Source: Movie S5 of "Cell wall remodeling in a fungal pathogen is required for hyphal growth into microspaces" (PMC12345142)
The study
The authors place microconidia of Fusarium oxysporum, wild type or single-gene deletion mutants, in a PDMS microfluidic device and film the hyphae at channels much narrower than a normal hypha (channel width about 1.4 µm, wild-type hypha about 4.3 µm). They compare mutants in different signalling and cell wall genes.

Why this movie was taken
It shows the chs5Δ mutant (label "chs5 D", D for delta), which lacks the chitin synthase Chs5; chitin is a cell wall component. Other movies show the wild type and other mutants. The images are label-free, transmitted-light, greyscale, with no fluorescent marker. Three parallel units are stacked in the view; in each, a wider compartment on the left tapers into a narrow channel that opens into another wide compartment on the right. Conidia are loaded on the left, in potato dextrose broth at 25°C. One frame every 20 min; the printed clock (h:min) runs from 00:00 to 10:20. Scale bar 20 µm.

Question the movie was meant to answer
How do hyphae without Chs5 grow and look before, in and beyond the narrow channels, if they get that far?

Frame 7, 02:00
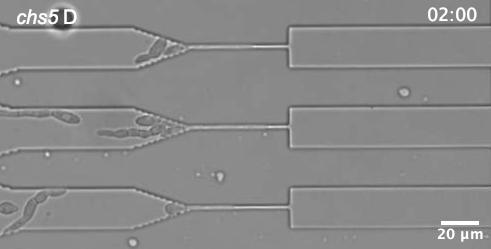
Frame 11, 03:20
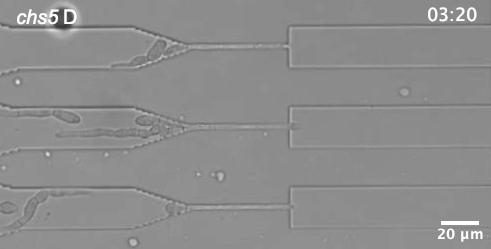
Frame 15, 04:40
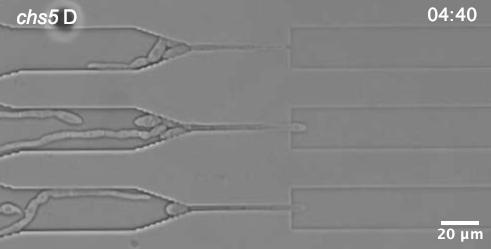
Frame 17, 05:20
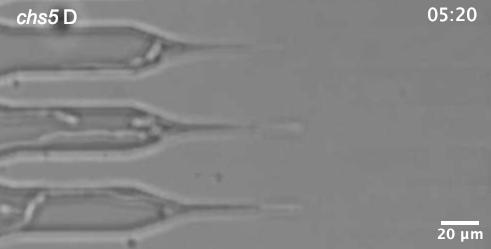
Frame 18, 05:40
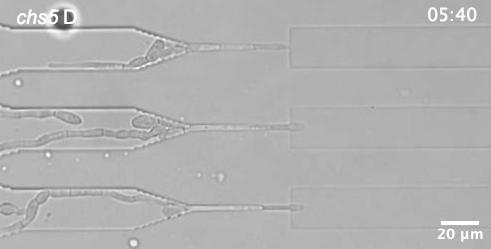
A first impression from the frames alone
Three apices stop within a common time window at different positions, and the first stops seem to precede the gross change in the far fluid. Seen: the upper tip stops about 3 µm inside its exit by 03:00, the middle pauses at about 03:00-03:20 and ends about 9 µm out by 04:00, and the lower stalls 7-8 µm out by 04:40. Loading-side tubes keep extending at about 0.35 µm per minute. Most of the far optical fading comes after 03:40. Inference: a pure defect in re-expanding after exit does not explain the upper tip, which was still confined, while a purely osmotic arrest must have acted before the change became obvious. Loss of tip polarity or supply after long confinement, plus a later osmotic block, would fit both. Three hyphae cannot decide.

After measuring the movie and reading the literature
Three tips stall near the narrow-channel exits together
In one movie, all three mutant fungal threads in narrow channels slowed sharply within the same 40 minutes, one still inside and two at or beyond the exit, around when the fluid ahead of them began to change optically, though which came first could not be settled.

What would settle the cause could not be done. Focus hides the far-wall signal in the frames where the tips stall, and there is no second chs5Δ movie, perfused outlet or polarity marker. What follows is one field and three hyphae.

The stalls are real. Three of three channel hyphae slowed sharply between 02:40 and 03:20. The upper stopped about 3 µm inside its exit by 03:20. The middle stalled about 8 µm outside by 02:40-03:00 and crept to 9-10 µm. The lower fell from about 11 to 1-3 µm per frame as it emerged and ended about 9 µm out. Two of two fed-side tubes showed no such stop. None of the three resumed by 10:20. The stall is thus local to the far side and follows time more closely than position.

The far fluid also changed. Compared with the near walls, and with sign, far-wall contrast fell almost linearly from 04:00, reached zero at 05:20 and inverted at six of six walls. The fluid therefore passed the refractive index of PDMS. Whether it changed before the stalls is open. The matched-focus comparison gives a 16-22% fall by 03:40, and the linear part extrapolates back to about 02:20-02:40. The focus-corrected values at 03:20-03:40 are still 0.88-0.96, which speaks against an early change. So the reader may be right that the stalls came first. The reader's inference is weak for another reason: by textbook indices, wall contrast hardly responds to moderate concentration, so osmotic stress could act unseen.

I favour one shared far-side cause, osmotic (about 50%) or loss of flow (about 15%), over loss of polarity after confinement (25%). Plugged channels and drying are inferred from pumped flow in the Methods and known evaporation from PDMS chambers.

Several results count against the osmotic reading. In wild type, far/near contrast was mostly 0.5-0.7 in frames 10-21 and then recovered, yet one tip advanced in its channel and another grew slowly outside during that time. That slow growth followed by speeding up fits a fluid effect, but also a normal pause. In Fig. 3A wild-type hyphae have emerged into a far compartment slightly brighter than PDMS. chs5Δ colonies grow at 1.2 M sorbitol.

The paper reports poor chs5Δ passage; the passages read mention neither timing nor fluid. Stopping in or after such channels is known in other fungi (PMC8092280). What is left as new is the shared timing in this field. The bright far compartment beside arrested mpk1Δ tips in Fig. 3A is a lead only.

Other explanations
1. Confinement-induced loss of polarity or supply in chs5Δ, with the fluid change later (first reader): about 25%. For: chs5Δ pass rate 39% of wild type; Neurospora tips stop in or after channels with loss of the Spitzenkörper; corrected contrast allows fluid change after the stalls. Against: shared timing although positions differ; no clear tip swelling. No polarity marker, untested.
2. Loss of flow through plugged channels (nutrient, oxygen, pressure) rather than osmolarity: about 15%. For: side-specific timing; pumped flow in Methods. Flow was not visible, untested.
3. Ordinary pause near the exit, sharing a time by chance: about 10%. For: three hyphae only; the paper says some wt hyphae stop temporarily after emerging. Against: the upper tip is confined; 0 of 3 resume to 10:20, at least 5 h.
4. Focus or tilt imitating the fluid change: rejected from frame 13 on (sign inversion at all six walls), not rejected for frames 4-12.
5. Air entry: unlikely; it should raise wall contrast (inference).

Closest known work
Nearest opened: PMC8092280 (passages): same type of device; hyphae of N. crassa and others stop in or just after channels, with loss of the Spitzenkörper; 0.6 M KCl improves passage. Same stall positions. Left as new: only the shared timing of 3 stalls and the far-fluid change in one chs5Δ field. PMC12345142 (source, opened): reports reduced passage and arrest, not these two. PMC9599855 (opened by passages): solution in PDMS microchambers evaporates within a 24 h test; no fungi. PMC8262946 and PMC3677637: abstracts only (tip rupture in channels; yeast hyperosmotic growth and turgor).

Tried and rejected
Unsigned wall contrast mixes focus with fluid; replaced by signed regression. Linear focus correction was unstable near focus, and its frame 11-12 values go against an early fluid change. Automated front finding failed once the channel filled. Template amplitudes in wt were unstable in sharp frames; peak-to-trough ratios used instead. gas1 measurement used wrong rows and DIC shading and was discarded; mpk1 and fmk1 were only viewed. hog1 ratio mostly 0.4-1.1 with failed near-focus fits; its tips grew on after exit. Movies S7-S9 not opened (limit of 5). My earlier statement that all three tips were accelerating is withdrawn: the middle and lower were, the upper was roughly steady. The earlier label 'artefact' is withdrawn because the device cause is untested.

